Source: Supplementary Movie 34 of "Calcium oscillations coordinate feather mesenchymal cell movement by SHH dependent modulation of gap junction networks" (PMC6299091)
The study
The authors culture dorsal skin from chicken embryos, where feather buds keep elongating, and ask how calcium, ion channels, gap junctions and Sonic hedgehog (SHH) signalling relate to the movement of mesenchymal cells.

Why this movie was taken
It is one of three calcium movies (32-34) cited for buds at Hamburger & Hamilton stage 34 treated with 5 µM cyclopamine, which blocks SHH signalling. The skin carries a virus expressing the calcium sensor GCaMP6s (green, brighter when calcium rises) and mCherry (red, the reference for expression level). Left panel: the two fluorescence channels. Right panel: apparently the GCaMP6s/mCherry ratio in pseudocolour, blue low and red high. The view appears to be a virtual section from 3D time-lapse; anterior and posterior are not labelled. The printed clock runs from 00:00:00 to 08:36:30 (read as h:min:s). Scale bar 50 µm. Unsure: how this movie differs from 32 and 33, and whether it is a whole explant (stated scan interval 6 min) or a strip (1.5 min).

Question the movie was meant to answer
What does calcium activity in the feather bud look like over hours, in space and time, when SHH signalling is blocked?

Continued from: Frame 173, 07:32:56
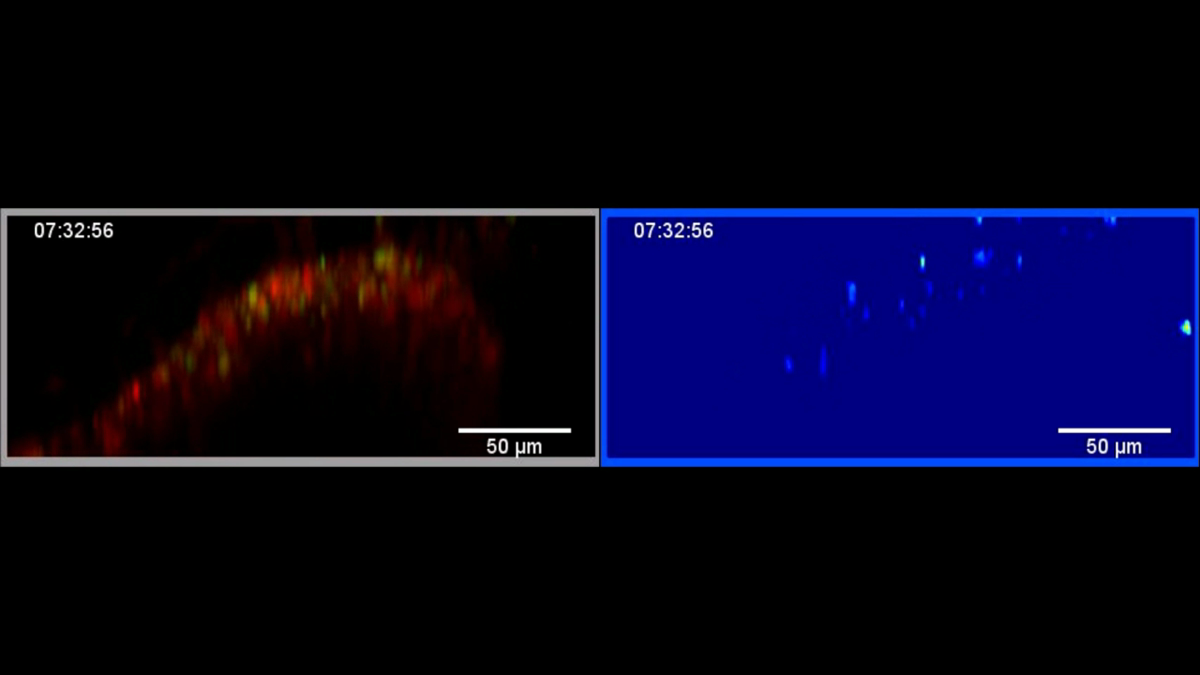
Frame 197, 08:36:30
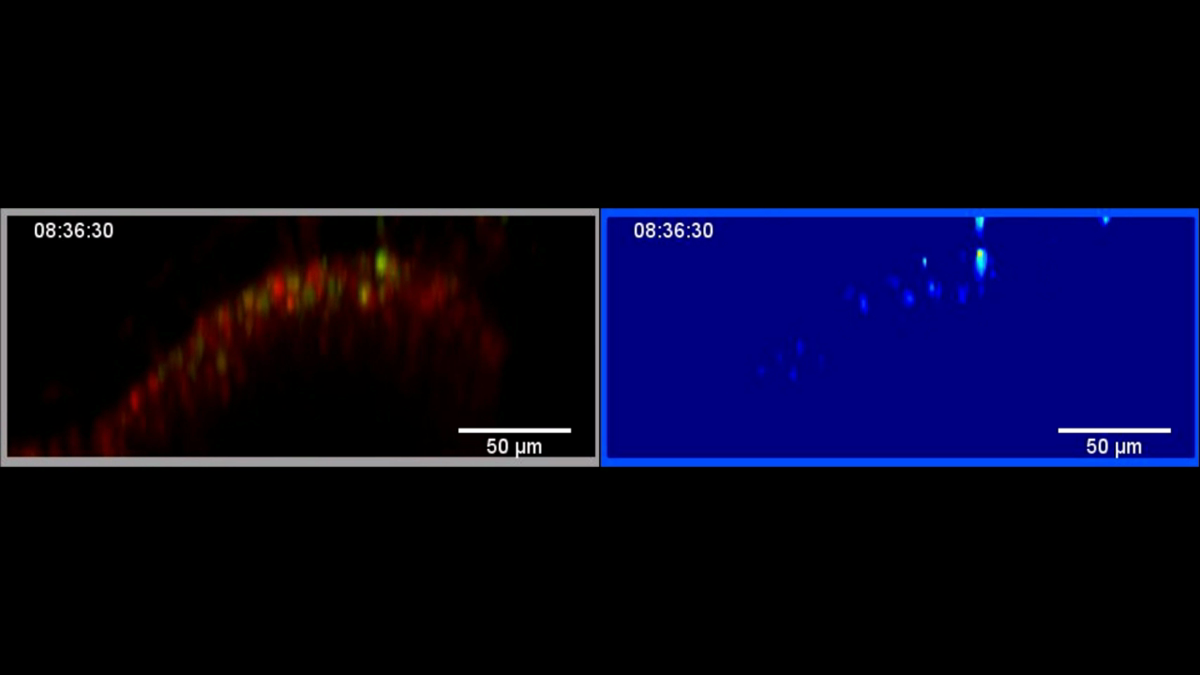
The bud's calcium-quieter state proves to be a lull: one crest cell enters another sustained elevation. It lies on the far crest, within a few micrometres of where mCherry and GCaMP6s had dimmed together, so it may be that cell or its neighbour. Its ratio climbs sharply by 07:40:53, peaks around 08:04:43 and remains moderately high, with fluctuations, at 08:36:30. GCaMP6s brightens at this site while mCherry hardly changes, favouring raised calcium over cell movement alone. Continuing influx or repeated store release could sustain it, though stress remains possible.

About 17 µm away on its deeper side, a cell rises by 07:48:49, after a neighbour about 8 µm from it flashed at 07:40:53; its ratio then subsides over roughly 45 minutes. That order permits local coupling, but the neighbour brightens again at 07:56:46 without any matching rise, so independent firing is equally plausible. The deeper-side cell still shows GCaMP6s, now matched by mCherry, so brightness alone would overstate its calcium. The shoulder cell fades to near baseline.

Across these hours, cyclopamine-treated cells still raise calcium, but the sampled activity stays local and asynchronous, with no bud-wide coordination. Without a control here, SHH dependence cannot be judged, nor can faster waves or deep-core activity be excluded.

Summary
The feather bud is an epithelium over a mesenchymal core. Its cells can raise calcium by influx or store release, lower it with pumps, and may share signals through gap junctions. With cyclopamine blocking Smoothened, the bud began calcium-quiet (00:00:00), although mCherry marked many infected cells. Isolated rises followed from 00:31:47, then a small crest cluster from 01:19:27. Activity stayed asynchronous: flank foci appeared and faded between about 01:51 and 03:02, separate cells were high at 04:06:20, and foci became more frequent from 04:22, reaching about ten at 05:17:51 and falling to about half that by 06:21. One crest cell stayed high from about 05:41 to 06:29, while a shoulder site was elevated for hours, probably in two adjoining cells in turn. After a lull around 07:32:56, a far-crest cell rose by 07:40:53 and remained moderately high at 08:36:30. Most foci lay in the outer layer, probably epithelium or superficial mesenchyme. Cells beneath usually stayed low, and the core was too dark to judge.

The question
The movie answers partly. With SHH signalling blocked, detectable calcium activity is sparse, local and asynchronous, ranging from rises lasting one scan to elevations lasting tens of minutes or longer. Near-silence at 00:00:00, the cluster at 01:27:24, separated cells at 04:06:20, the numerous foci at 05:17:51 and the sustained crest cell at 08:36:30 show this best. No bud-wide synchrony appears. In another recording from this study, of an elongating stage 34 bud in a skin strip with no stated inhibitor, a patch of distal tissue about 100 µm wide rises together within about 17 minutes and stays raised through the hour. That contrast fits a role for SHH in coordination, but preparation, timing and ratio scale differ, and cyclopamine has effects besides blocking SHH signalling (PMC12136001), so this movie alone cannot show it. Displayed time points about 8 minutes apart could miss fast waves; the dark core could hide mesenchymal activity; and the ratio is unreliable where mCherry is weak.

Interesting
First, neighbouring cells have very different calcium durations. Different channels, pumps or cell types could explain this, but so could stress. I am fairly confident of the range, not the cause. Faster imaging with channel or store-release blockers, a death dye and a calcium-insensitive GFP control would help.

Second, cells sometimes rise next to each other or in sequence (crest at 01:19–01:27, 04:46–05:10 and 07:41–07:49; flank at 02:39–02:47; shoulder at 05:02–05:18), while most neighbours stay low. Earlier work found that connexin 43 helps calcium signals pass between cells in feather buds (cited in PMC11161087), so coupling restricted to small groups is possible here. Confidence is low because coincidence or movement through the section could look similar. Gap-junction blockade, dye transfer and single-cell calcium uncaging would test it.

Third, the bud's profile changes. The crest moves roughly 13 µm outward by 04:06:20, as one flank also moves outward and the opposite flank grows fuller and steeper. Afterwards the crest changes little, but the first flank recedes by about 10 µm, leaving the dome lopsided. The bud may be growing and leaning despite cyclopamine, but drift or tilt of the tissue is equally plausible. Fixed landmarks, tracked nuclei and parallel untreated buds would separate these.

